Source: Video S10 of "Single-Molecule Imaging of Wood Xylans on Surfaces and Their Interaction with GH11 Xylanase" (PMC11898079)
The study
The authors use high-speed atomic force microscopy (HS-AFM) in liquid to image xylan, a plant cell wall polymer, from birchwood and beechwood on differently charged surfaces, and to test how it responds to a xylan-targeting enzyme. No cells are filmed.

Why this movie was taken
It follows beechwood xylan (BEX) assemblies on AP-mica (mica treated with APTES, expected to be weakly positively charged) in an experiment with a GH11 endoxylanase from Neocallimastix patriciarum. Enzyme was added during measurement, to about 11.8 nM, in 100 mM sodium phosphate buffer, pH 6; the moment of addition is not marked in the frames seen. Single panel, tapping mode. Nothing is fluorescent: colour is height, from black (0) to white (about 13 nm), on the bar at right. The axes are in nm, with a field of about 400 by 400 nm. The printed clock runs from 0 s to 145 s; the frame interval is not stated. The scanning tip can itself disturb the sample.

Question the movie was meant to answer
Do the xylan assemblies change in number, size, shape or position over time with xylanase, and if so, how?

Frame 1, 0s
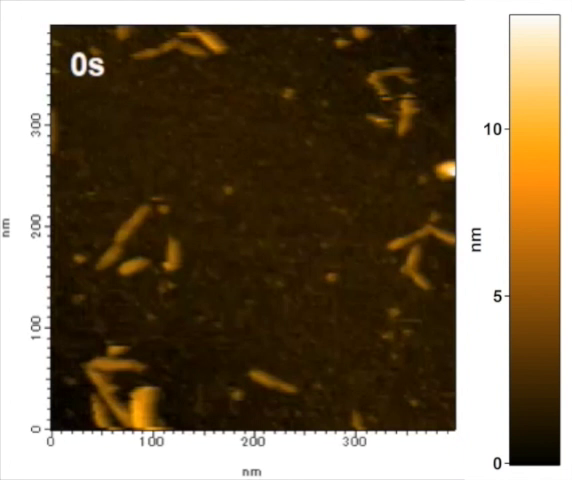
Xylan chains lie here as compact, rod-like assemblies held on AP-mica, before any change can be judged. Beechwood xylan is a β-1,4-linked xylose backbone with occasional 4-O-methylglucuronic acid side groups. Those acids are negatively charged at pH 6, so they probably help bind it to the weakly positive surface. Sparsely substituted stretches are known to associate side by side. That fits the isolated rods, roughly 40–80 nm long and standing a few nanometres above the background: a single chain is under 1 nm thick, so each rod must contain many chains (the tip exaggerates width, not height).

Several rods meet end to end or at angles, and near the lower-left corner a thicker, taller block sits among thinner rods, probably a larger bundle. Small dots between them could be short xylan fragments, small aggregates or protein; height alone cannot say which.

GH11 endoxylanases cut internal xylose–xylose bonds, binding unsubstituted stretches in a narrow cleft. The experiment asks whether the enzyme can reach chains packed within these assemblies. Digestion might thin, shorten or break up rods, whereas loosened chains could also detach or regroup. The tip could shift rods too, and whether enzyme is already present is unknown, so this frame serves as the starting reference.

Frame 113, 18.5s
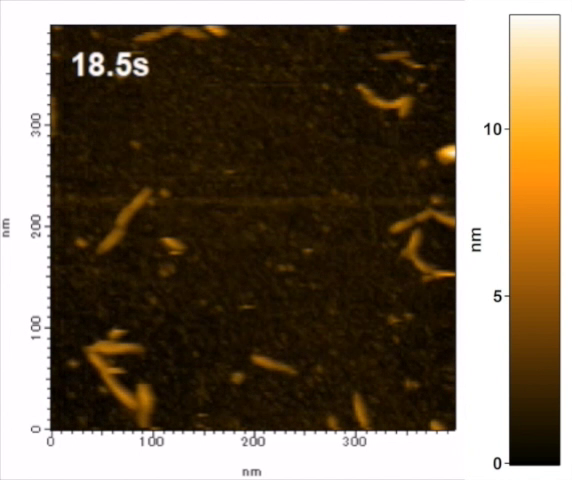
The xylan assemblies are being selectively lost and rearranged: some leave within seconds while their neighbours stay intact. The thick block near the lower-left corner breaks into ragged scan lines, then gives way to a narrower, lower rod by 9 s, and the rod beside it disappears too. Such raggedness means material moved during scanning, so my "larger bundle" was probably at least partly a loosely held, mobile assembly. Farther up, a short oval assembly swings against the upright rod, shortens and is gone by 15 s; by 18.5 s only a short, differently oriented piece remains where the upright rod stood.

Xylan is also regrouping. Near the right edge, an angled pair gains length at its free end, and above it separate pieces give way to a curved, joined assembly, probably by end-to-end association of mobile material.

The diagonal pair and the isolated rod hardly change beyond shared drift. This patchiness suggests uneven attachment; tip forces or weak binding could explain it, so xylanase cutting is not yet shown.

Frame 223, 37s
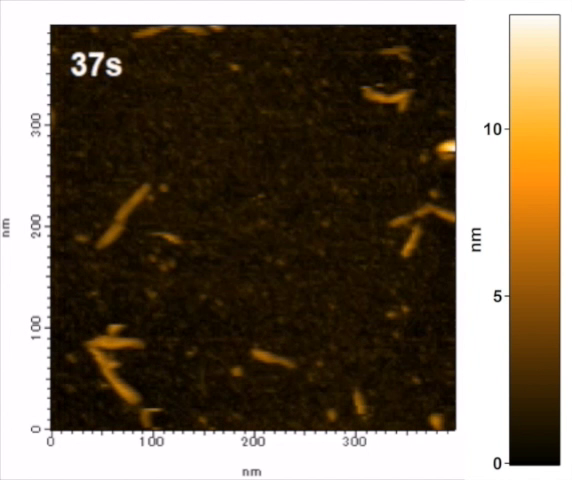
Xylan is being lost a whole segment at a time, and it comes free where rods meet. In the lower-left cluster, the upright rod throws off brief side streaks near its upper end at 20–23 s, turns ragged there from 25.5 s and piles up taller at the junction until 36.5 s. By 37 s only a stub remains, while the diagonal rod it touched keeps its length. Near the right edge, the hooked assembly loses its lower arm in a similar way: streaky at 30.5 s, a remnant at 34 s, then only the short upper rod. The curved assembly above carries an upward arm on and off from 19 s and has lost it by 25.5 s. These rods were therefore probably weakly joined rather than fused.

The small piece beside the long diagonal pair swings upright, tilts the other way, then thins to a sliver, as if held at one point.

The diagonal pair and the isolated rod persist. Even surface digestion should thin all rods gradually, so loosening and tip-assisted detachment fit better, though xylanase cutting at exposed contacts could help release segments.

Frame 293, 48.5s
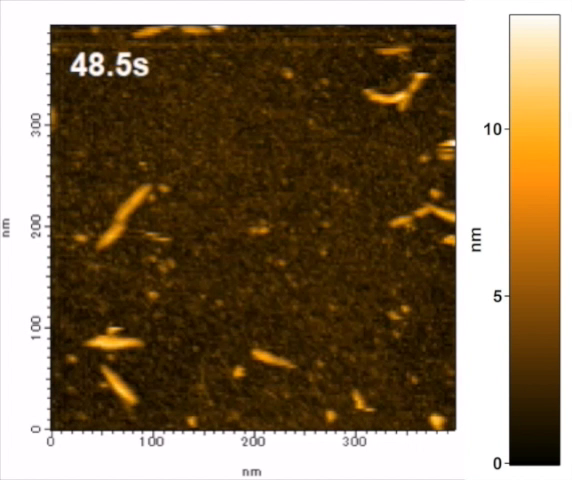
Xylan junctions keep giving way while loose pieces are shuffled rather than steadily consumed. In the lower-left cluster, the diagonal rod carries a thin side spur from 40.5 to 44.5 s, then by 46.5 s loses roughly its upper third, including its contact with the horizontal rod. The remaining part stays separate at 48.5 s. Breakage at a weak contact fits, though enzyme cutting there is possible.

Near the right edge, the short rod below the angled pair touches it at 39 s, breaks away, reappears turned at 40.5 s and is gone from there by 41 s. A fragment shows at the field's edge by 42.5 s, possibly the same rod. The curved assembly above regains an upward arm by 42.5 s, where it had lost one earlier, so that end probably captures passing material repeatedly. The sliver beside the diagonal pair regains width and keeps changing orientation, so its earlier thinning was probably motion, not digestion.

The diagonal pair and isolated rod keep their outlines. At 48.5 s rods, background and speckle all look stronger together, just as the tall body at the right edge is only partly traced. Each scan's height scale is apparently stretched to its tallest feature, so this shows neither growth nor enzyme adsorption.

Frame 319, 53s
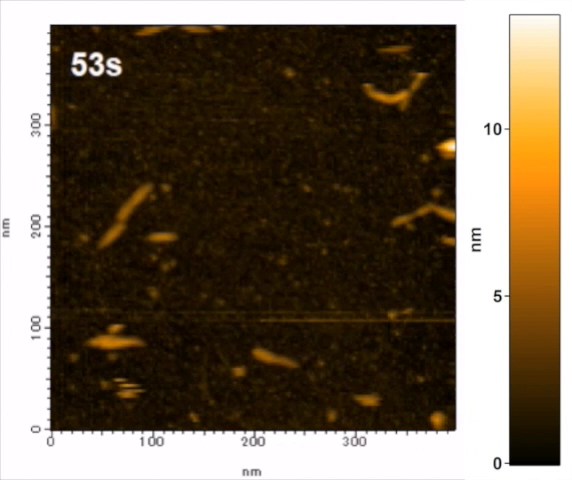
The xylan rod that broke away from the lower-left cluster is now lost, showing that separation can leave a segment poorly anchored. The rod keeps its outline until 51.5 s, then turns into broken streaks by 52 s and remains only as short scan lines at 53 s. Gradual trimming by xylanase would not easily explain such a sudden loss; detachment or rapid movement under the tip fits better, though prior cutting could have weakened its hold.

Loose xylan can also settle again. The small piece beside the diagonal pair shifts downward, nearly vanishes by 51 s, then a compact rod about 30 nm long lies there at 52–53 s: either the same piece re-adsorbed or another captured. Near the bottom edge, another small piece swings flat. Both end parallel to the scan lines, so the tip probably helped align them.

The diagonal pair and isolated rod persist. By 53 s rods, background and speckle have all dropped back together, as expected when the height display rescales, so no enzyme layer needs to be invoked.

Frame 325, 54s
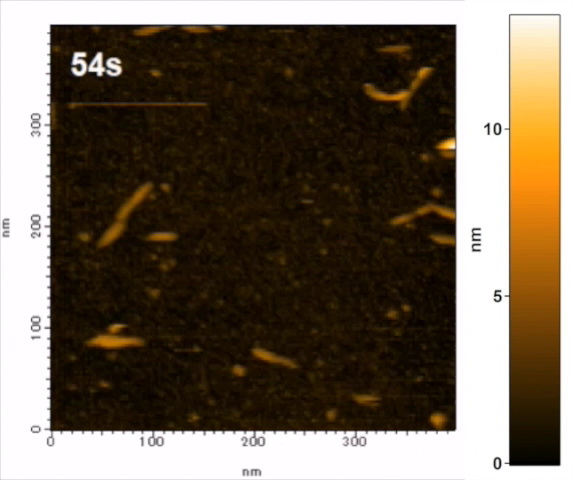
The broken-off xylan rod in the lower-left cluster now finishes leaving: its streaks shrink to a small remnant at 53.5 s, and by 54 s the site is nearly bare. Going from a full rod to almost nothing in about 3 s again suits detachment better than end-to-end digestion, although the frames cannot show whether xylanase cut its contacts first.

The compact rod beside the diagonal pair keeps its position and length, so that piece has probably settled on the surface, at least briefly. In contrast, the small piece near the bottom edge becomes thinner and fainter, through either movement or partial loss. Near the right edge, the curved assembly's upward arm reaches slightly farther, and the short rod below the angled pair slides farther into view, so mobile xylan is still being repositioned.

A small particle, xylan fragment or protein, appears in the upper left and stays for two scans. The broad height rise at 53.5 s vanishes within one scan, so it is a scanning disturbance rather than an enzyme layer.

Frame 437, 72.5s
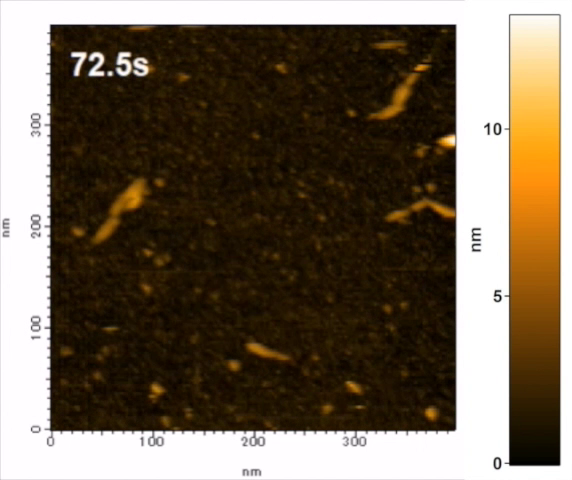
Xylan is moving between assemblies as well as leaving the surface. In the lower-left cluster, the horizontal rod is whole at 62.5 s and gone at 63 s, leaving only a streak, while the small stub beside it survives as a flickering remnant. Losing so many packed chains within a single half-second scan fits release of the whole rod better than progressive xylanase trimming, though cutting could have loosened its hold. A compact particle to its lower right was already there by 61 s, before the loss, so it is captured or adsorbed material and not a piece of the released rod.

The compact rod beside the diagonal pair breaks into streaks at 57 s, re-forms, then thins to a line by 66.5–69 s, so my "settled" reading was too strong. It is gone as streaks appear against the pair's upper rod at 71.5 s, and by 72–72.5 s that rod has a taller bulge on its near flank. The timing makes side-on capture of that piece likely; local loosening of the rod is an alternative.

The curved assembly loses its left arc by 56 s and becomes a bent rod with a foot. The short rod below the angled pair leaves by 60 s. The isolated rod persists.

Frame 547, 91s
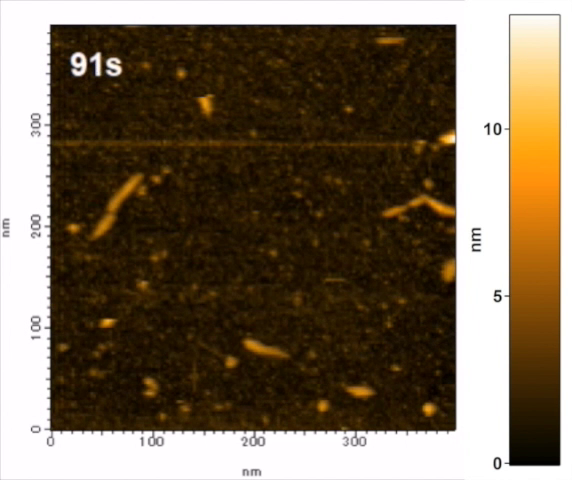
The xylan assemblies keep exchanging loose pieces while well-anchored rods hold their shape. The bulge on the diagonal pair's upper rod breaks into a streak at 74.5 s and is gone by 75 s, leaving a smooth rod of about the same length. This supports a briefly captured piece over local loosening of the rod. A compact piece appears roughly 100 nm away in the same scan, possibly that material re-adsorbed. It then stays in place until 91 s, but its ragged, changing upper end suggests it is held mainly at its lower end.

The bent rod above the angled pair, about 80 nm long, is whole at 90 s, reduced to its lower foot at 90.5 s and gone at 91 s, while the short rod above it remains. Its upper tip was already streaky, so a loosely bound end may have preceded detachment; xylanase could have weakened its hold, but loss within a second without progressive thinning looks like release.

The small piece near the bottom edge becomes a flat rod by 74.5 s and stays, fitting re-adsorption. From about 84 s another large body enters at the right edge below the angled pair. The diagonal pair, angled pair and isolated rod persist, arguing against uniform surface digestion.

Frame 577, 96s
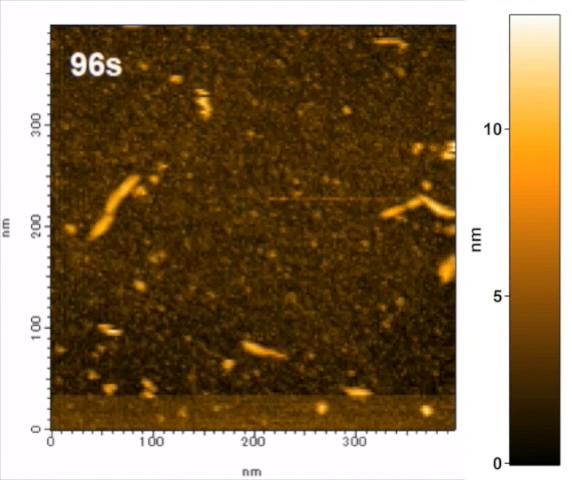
Loosely held xylan is moving about its attachment points while the well-anchored rods stay put, with no clear net loss of large assemblies. The compact piece above the diagonal pair breaks into separate scan lines from 92 s, re-forms as a continuous rod about 25 nm long at 95 s, then turns ragged again by 96 s. Its lower end hardly moves, supporting tethering there with a swinging upper end; its apparent break-up was motion rather than xylanase cutting.

The lower-left stub is missing at 92.5–93 s and 95 s, but a short streaky piece lies there again at 96 s, so it is probably exchanging between held and mobile states. A particle appears below it by 95 s and persists at 96 s, perhaps a re-adsorbed fragment. At the right edge, the tall piece above the angled pair shrinks and becomes streaky from 95 s, suggesting a loosening hold.

The diagonal pair, angled pair and isolated rod keep their outlines. Rods and background look higher together from 95 s as that tall piece shrinks, because each scan's height scale is apparently stretched to its tallest feature. Only the step near the bottom of the 96 s scan is a baseline jump; neither shows rod thickening or enzyme binding.

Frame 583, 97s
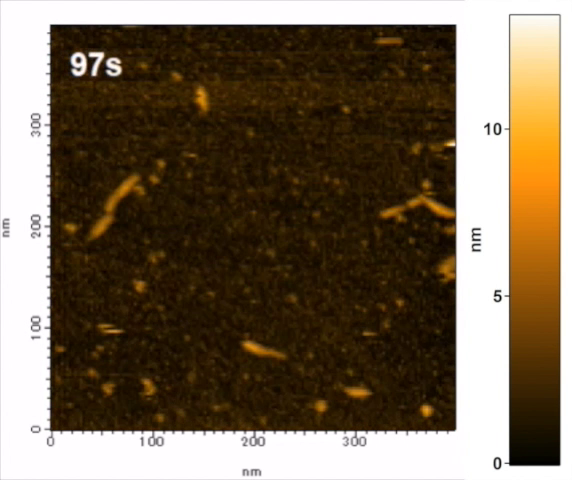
The weakly held xylan keeps moving over this second while the anchored rods stay put. The compact piece above the diagonal pair is ragged at 96 s, gathers into a solid lower body with a broken upper end at 96.5 s, and is a continuous rod about 25 nm long by 97 s. This repeats its earlier re-forming and again supports a swinging tether rather than cleavage.

Other material holds less well. A small particle beside the isolated rod is gone by 96.5 s, probably swept off or desorbed, although the rod keeps its outline. The tall piece at the right edge is traced only as a single streak by 97 s, yet that streak is still the tallest thing in the field, so the piece is loosely held and moving, not digested down. The lower-left stub still flickers between streaks.

The diagonal and angled pairs look lower, but the background drops in proportion and their lengths hold. The height display has rescaled to the tall streak, so this is not thinning by xylanase.

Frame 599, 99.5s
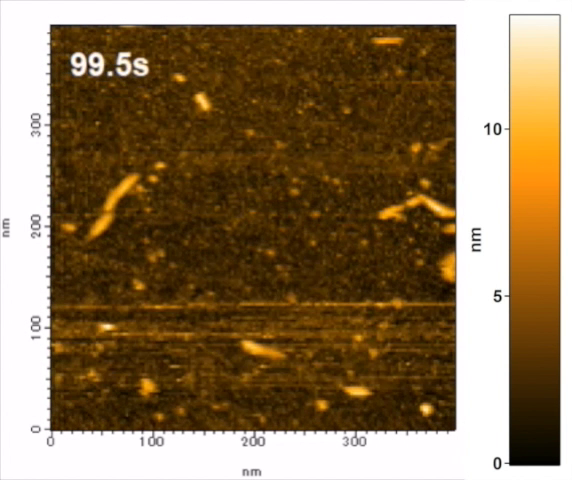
Weakly held xylan keeps leaving while the anchored rods stay put. At the right edge, the tall piece above the angled pair flickers as streaks until about 98.5 s, fades at 99 s and is gone by 99.5 s except for low, faint material. This bears out its loosening hold and fits detachment or a move out of view, not gradual digestion.

In the lower-left, the particle that had settled below the stub stays until 99 s and is missing at 99.5 s. Scan lines disturb that region in the same pass, so the tip may have swept it off. The stub contracts from offset streaks to one compact spot, probably a brief pause rather than firm anchoring.

The piece above the diagonal pair loses and regains its upper end, then becomes a shorter, tilted rod at 99.5 s. Its earlier recoveries make this another swing rather than proof of xylanase shortening. The diagonal pair, angled pair and isolated rod keep their lengths, so no surface-wide digestion is evident.

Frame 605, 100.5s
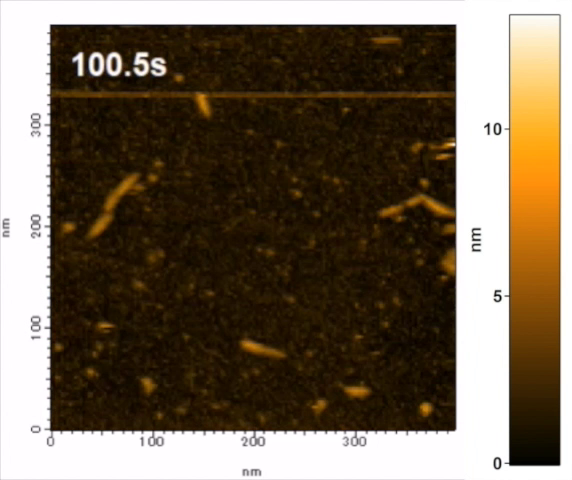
Weakly held xylan is still moving without leaving for good. At the right edge, streaks appear at 100 s where the tall piece above the angled pair had faded, and by 100.5 s one is again among the tallest features in the field. Its absence at 99.5 s was therefore probably brief movement out of reach, not the final loss I suggested, although a different piece arriving cannot be excluded.

The larger body below that pair, cut by the field edge, has its lower part broken into streaks at 100 s and is rounded again by 100.5 s, so it is loosely held too. The piece above the diagonal pair recovers its length after a one-line gap at 100 s, again pointing to a swinging tether rather than xylanase shortening. The lower-left stub slips back from a compact spot to thin streaks.

The diagonal pair, angled pair and isolated rod keep their lengths. They look lower and thinner, but the background falls in proportion as the tall streak returns and resets the height display, so this is not digestion.

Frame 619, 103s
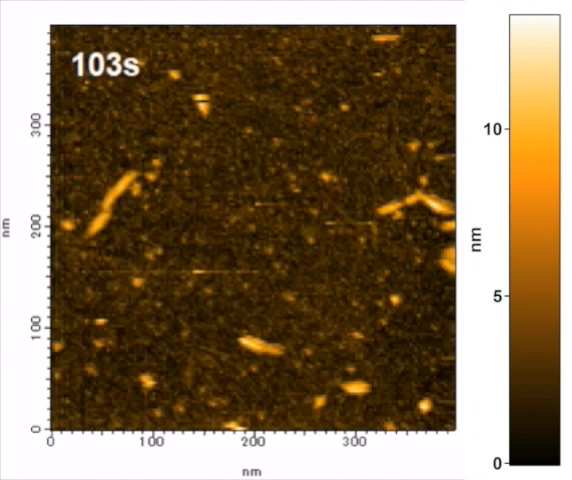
The well-anchored xylan rods keep their lengths while small pieces shift around them. Beside the diagonal pair's upper rod, a faint particle becomes a distinct blob by 102 s, broadens against the rod's flank at 102.5 s and is separate again by 103 s. The rod's outline is unchanged, so this looks like brief contact by a mobile fragment rather than material cut from the rod, although height cannot exclude protein.

The piece above the pair has a ragged upper end from 101 s and a gap across it at 102.5–103 s while its lower end stays put, as in its earlier tethered swings. At the right edge, the tall piece remains as bright streaks through 102.5 s, then is missing again at 103 s; its earlier return makes permanent loss uncertain. A particle to the left of the large right-edge body becomes clear at 101 s and stays, probably a settled fragment.

Rods and background rise together at 103 s, as the tall piece drops out and the height display stretches to the rods, so their fuller look is not growth. No progressive digestion by xylanase is evident.

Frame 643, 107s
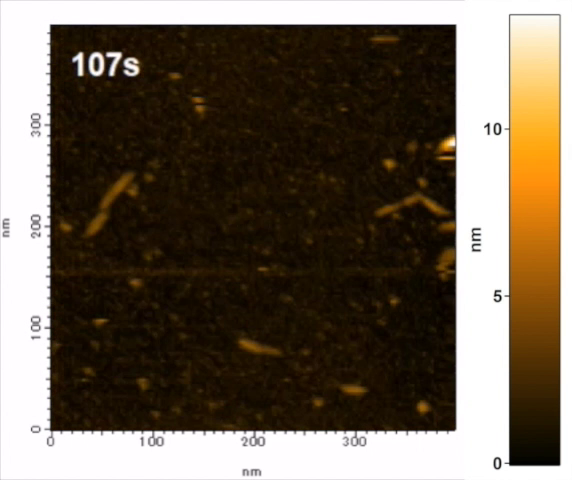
Loosely held xylan is still changing shape and position while the anchored rods keep their lengths. At the right edge, the tall piece above the angled pair is out of view until a bright streak appears at 105.5 s, and by 107 s a broad, very tall body has re-entered. This favours a mobile assembly, or a newly arrived one, over the permanent loss left open earlier.

The large body below it changes from rounded at 104 s to a hollow, crescent-like form by 105–106 s, then has a streaky lower end at 107 s. It is probably a bent or looped assembly shifting at the field edge; loosening by xylanase is possible but unproven. A particle settles above the angled pair at about 104.5 s and remains.

The piece above the diagonal pair re-forms as a tilted rod at 104 s and is broken again by 107 s, another tethered swing. The anchored rods look thin and low at 107 s, but the background falls in proportion: the height display has been compressed to fit the returning tall body, so this is not digestion.

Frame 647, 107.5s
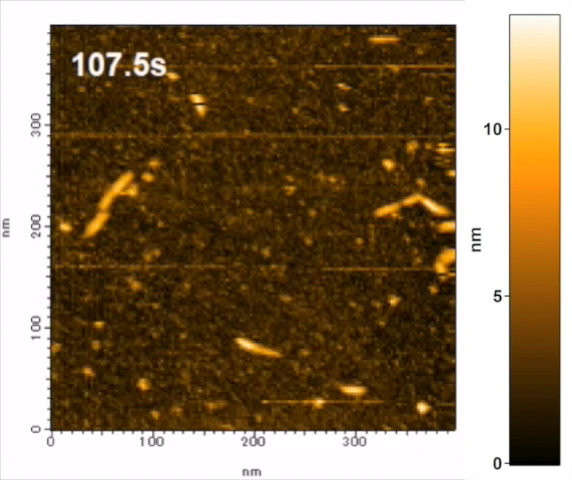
Loosely held xylan is again the only material that clearly moves in this half second, while the anchored rods hold. At the right edge, the very tall body that had re-entered above the angled pair is reduced to a few thin streaks. Such a fast loss fits an assembly swinging or sliding past the field edge, not digestion of its packed chains. The large body below regains a more continuous, hooked outline, so its broken lower end at 107 s was probably motion rather than cleavage.

Beside the diagonal pair, the small particle now seems joined to the upper rod's flank by a short bridge. Renewed contact by a mobile fragment is likely, though the stretched height display could make a faint link easier to see. The tethered piece above fills out to a rod with one narrow gap, and the lower-left stub tightens from a streak to a spot.

Rods and background rise together as the tall body leaves and the height display stretches again, so the rods' fuller look shows neither growth nor xylanase binding.

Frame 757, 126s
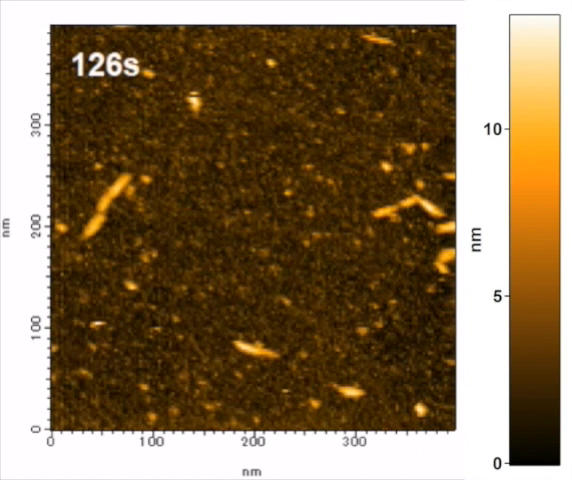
The beechwood xylan is now mostly in a holding state: anchored rods keep their lengths over about 18 s, and turnover is confined to loosely held pieces. The diagonal pair, angled pair and isolated rod show no sustained shortening. The angled pair's left arm looks slightly pinched from 123 s, but this is too small to call thinning by xylanase.

At the right edge, the large hooked body breaks into streaks at 109 s, is out of view until about 114.5 s, returns curved by 115.5 s, breaks up again around 123 s and is hooked at 126 s, so it is probably swinging about a hold outside the field. The tall assembly above the angled pair shows once more at 108.5 s and is then absent, making detachment or lasting displacement likelier than brief swinging.

The tethered piece is whole at 110.5–111 s, collapses to a spot at 111.5 s, then stays more compact with a flickering upper end; folding, tilting or partial loss could explain this. The particle beside the diagonal pair stays at the upper rod's flank while its link comes and goes, supporting loose contact. A compact rod also lands to the right of that pair at 118 s, has turned by 118.5 s and is gone at 119 s, so mobile xylan still lands without being kept.

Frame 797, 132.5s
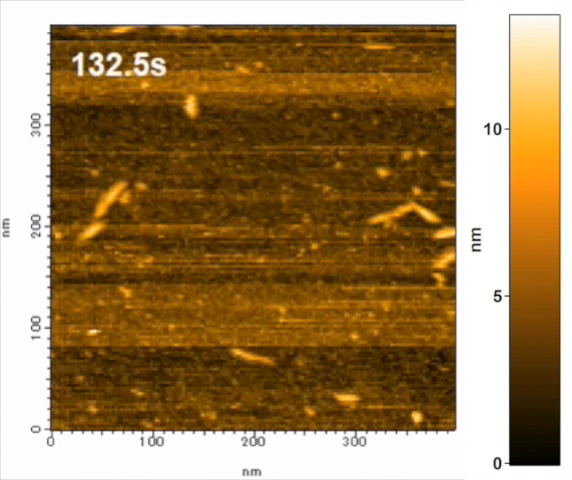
One of the steadiest xylan joints gives at the end of this interval, after several seconds in which only weakly attached pieces pivot. The diagonal pair's lower rod has held its direction to within a few degrees, but at 132.5 s it lies turned by about 15° and a gap separates it from the upper rod. Both rods keep roughly their lengths, so this looks like a contact opening rather than chains being trimmed. Strong height banding crosses the same scan, so one view cannot separate lasting movement from disturbed scanning, and it does not establish xylanase cutting.

The tethered piece above the pair splits into streaks at 128 s, tilts as a whole rod at 129 s, shows a gap again at 130.5 s and stands upright, almost 25 nm long, at 132.5 s. This recovery weakens my earlier option of partial loss and favours tilting or folding about a held end. A thin rod near the top edge reverses its tilt by 127–128 s, tilts back by 130.5 s and lies flat at 132.5 s, so it is probably pinned at one point too.

At the right edge, the hooked body's lower end is ragged at 130.5 s, continuous at 131 s and separate at 132.5 s, most likely renewed swinging, although cleavage cannot be excluded. The angled pair and the isolated rod keep their lengths.

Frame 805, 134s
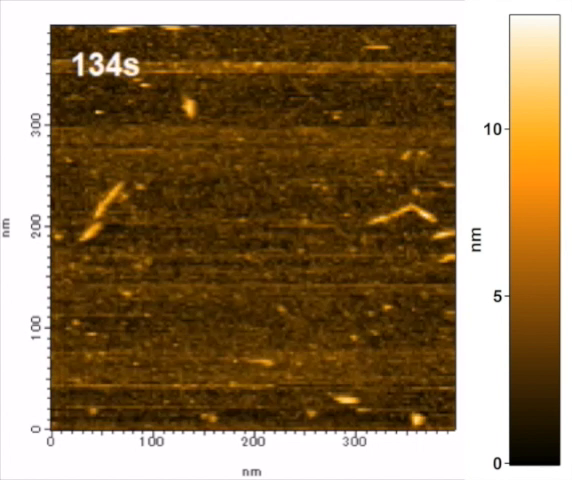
The isolated xylan rod, until now one of the steadiest assemblies, gives way within about 1.5 s. At 132.5 s it is a continuous rod roughly 45 nm long. By 133 s its upper-left half is taller and carries a short side spur, and by 134 s that half is gone, leaving a low, flat remnant about 25–30 nm long. The falling background cannot explain this, because nearby small pieces remain distinct. My "well-anchored" label for this rod therefore holds only up to here.

The diagonal pair's lower rod stays turned through 134 s with the gap still open, so that joint did move. Two separate, long-steady assemblies giving way during the same disturbed scans points to a shared mechanical cause such as the tip. Xylanase cutting inside the bundles could have weakened them, but no clear gradual thinning came first. The spur and extra height suggest that chains lifted or split away before detaching, or that a passing fragment struck the rod.

At the right edge, the hooked body loses its separate lower piece by 133 s and is a short stub by 134 s, fitting another swing out of view or partial loss. The tethered piece gaps and re-forms tilted. The angled pair keeps its length.

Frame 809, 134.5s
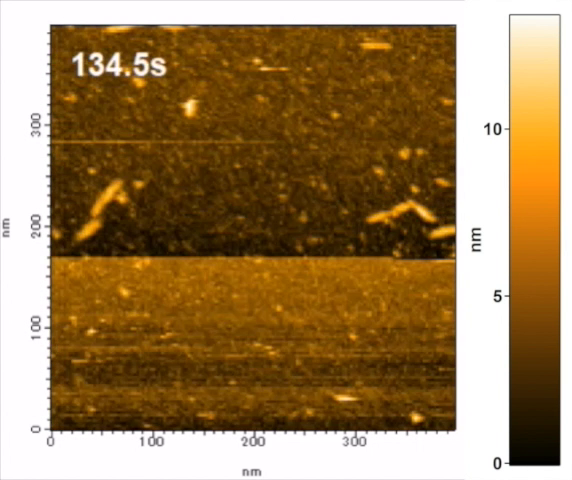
The isolated xylan rod goes on coming apart. The low, flat remnant left at 134 s is gone half a second later, and only two or three short, offset streaks lie just above its place, stepping down along a diagonal. Streaks like these mean the remaining material moved while it was scanned, so the remnant is probably lifting, pivoting or detaching, and it may yet reappear as other pieces have. Losing half the rod and then its hold on the surface within about 2 s looks more like failed anchoring than progressive trimming, although earlier xylanase cuts could have weakened it. The tip could also be responsible, because scan lines around it are disturbed.

The diagonal and angled pairs keep their lengths, and the tethered piece stays in place with a new small side projection. The sharp height step across the field is a baseline jump, not an enzyme layer. It crosses the lower right-edge stub, so that piece's apparent loss cannot be judged.

